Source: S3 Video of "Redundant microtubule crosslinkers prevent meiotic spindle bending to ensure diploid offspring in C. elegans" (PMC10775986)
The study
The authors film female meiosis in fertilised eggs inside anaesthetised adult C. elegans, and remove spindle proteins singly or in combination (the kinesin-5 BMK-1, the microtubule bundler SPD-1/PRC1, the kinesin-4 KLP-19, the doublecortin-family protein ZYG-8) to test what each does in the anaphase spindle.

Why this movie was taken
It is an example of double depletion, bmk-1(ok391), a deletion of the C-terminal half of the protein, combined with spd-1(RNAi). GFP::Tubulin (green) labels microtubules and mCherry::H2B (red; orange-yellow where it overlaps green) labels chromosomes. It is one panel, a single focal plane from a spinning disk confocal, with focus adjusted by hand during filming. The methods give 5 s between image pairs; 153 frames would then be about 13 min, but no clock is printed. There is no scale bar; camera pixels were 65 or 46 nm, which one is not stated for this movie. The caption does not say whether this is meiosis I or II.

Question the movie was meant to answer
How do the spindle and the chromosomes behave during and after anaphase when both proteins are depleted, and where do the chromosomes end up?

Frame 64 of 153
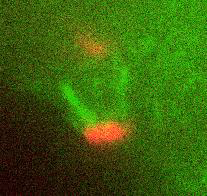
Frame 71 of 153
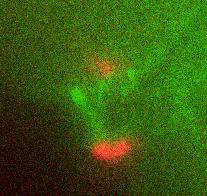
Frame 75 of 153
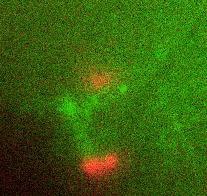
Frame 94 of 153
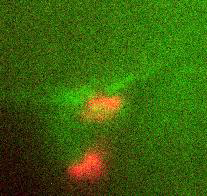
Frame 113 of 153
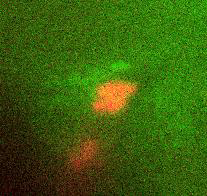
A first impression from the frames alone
Inner chromosomes appear to pass through the level of their own midzone bundles toward the cortex. Seen: at frame 75 the bright tubulin tips lie on the cortical side of the inner set. At 79-87 they are level with it, and by 92-100 they lie on its deep side while the two sets are closest. In a normal anaphase the midzone stays between the sets (established). Inference: because the midzone had opened around a tubulin-poor center, the chromosomes may have slipped through or past the gap, uncoupling chromosome position from the midzone. A simple bow of the spindle, or overlap of different depths, could give the same projection.

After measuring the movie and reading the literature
Inner chromosomes leave the egg past spindle remnants
In one worm egg lacking two spindle proteins, the chromosomes that should have stayed inside moved back past leftover microtubules gathered near the egg's edge, and the authors already report that both chromosome sets in this egg ended up outside as polar bodies.

Three tests that would decide the mechanism cannot be run: there is one egg, one focal plane, and no membrane, myosin or midzone marker. What follows is a description of that egg plus the authors' own scoring.

The chromosomes that should stay in the egg do change sides relative to much of the remaining spindle tubulin (1 of 1 egg). In frames 61-70 the spindle is already broken: bundles splay in a V from the outer chromosomes, and the inner set sits beyond their tips. The tips coalesce into a band. It lies 19 px toward the outer set at frame 73, level with the inner set at 82, and 25 px deep of it at 100. Three column choices on single frames agree. The outer set barely moves, so this is not drift; the inner set travels 33 px and the band about 11 px the other way.

The reversal is incomplete. The share of tubulin between the sets falls from 0.98 to 0.37, not to zero, then stays around a half, and refocusing at frames 148-149 shows bundles still joined to the outer set. A flank-only profile puts the crossing later, near frames 92-96. After frame 120 the offset is too noisy to use. The inner set came into focus as it crossed, so passing beside the bundles is not excluded.

The first reader's geometry needs one correction. The band lines up with the edge of the egg cytoplasm on the left and a diagonal boundary on the right, so passing it 'toward the cortex' probably means leaving the egg. The authors' legend says both chromosome populations were extruded as polar bodies. A Fig 2G panel that closely resembles frames 95-114 draws the cortex between the egg and both sets.

In S2, same genotype, an intact spindle bends into a U before breaking, leaving stubs deep of both sets. The fraction falls there too, 0.95 to 0.28, so a similar end state arises by bending, the route drawn in Fig 2A. The control, klp-19 double and myosin triple movies keep 0.93-1.00 between the sets. The crossing itself repeats in 0 of 4 other movies.

The paper's model is that weak spindles bend, both sets near the cortex, and both are sometimes expelled. Extrusion of all chromosomes is known in other mutants too. What is left is a sequence in one egg: break first, inner set deep, then return. A z-stack with a membrane or myosin marker would show whether it went through an open ring. As it stands this is a detail of a reported result.

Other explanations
1. U-bend with both ends swinging to the cortex (Fig 2A, 2C), about 12% as the whole account. For: S2 (1 of 1 other same-genotype movie) reaches a similar arrangement this way, with an equally low between-fraction. Against: no continuous arc joins the sets here; bundles were detached from the inner set first. A short out-of-plane link cannot be excluded.
2. Projection: the set passes above or below the bundles without changing compartment, about 8%. For: it sharpens as it crosses. Against: by eye the final order holds with the inner set sharp (126-132) and the outer set sharp (133-136), and the authors score both sets as extruded. Passing beside bundles while still leaving the egg is not excluded.
3. The band is partly new cortical or meiosis II microtubules, 20% for part of it (compatible with the best explanation). For: it extends along the boundary and persists. Against: tips coalesce into it at frames 70-79. No marker settles it.
4. Drift or splice: rejected; outer set static, no repeated frames, three windows agree.

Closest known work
PMC10775986 (source, opened): same movie, genotype and outcome. Left as new: only the sequence in this one egg (break, inner set deep, later return past the remnants), which the paper does not describe.
PMC7571700 (Schlientz and Bowerman 2020, opened): nearest other paper. Same: the in utero ring ingresses past one chromosome set before closing between the sets; it also cites csnk-1 knockdown extruding the whole spindle and all chromosomes, and klp-18 zygotes without an egg pronucleus. Differs: other mutants, no inner set passing its own bundles.
PMC7162913 (abstract only): nocodazole makes mouse oocytes extrude all chromosomes into the second polar body.
PMC10569601 (abstract only): microtubules oppose cortical ingression in meiosis I.

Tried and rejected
The between-the-sets fraction does detect a visible case (main 0.98 to 0.37; S2 0.95 to 0.28) but cannot separate a U-bend from a crossing, so it is not used as evidence for the route. S2 sets merge after frame 76 and were split by forced two-cluster assignment, so those values are approximate. Axis profiles were noisy after frame 112. Pixel size was not assigned, so distances stay in pixels. Fig 2G was compared with the movie by eye only; figure files are not in the sandbox. The movie ends before pronuclei, so loss of the egg pronucleus was not tested.

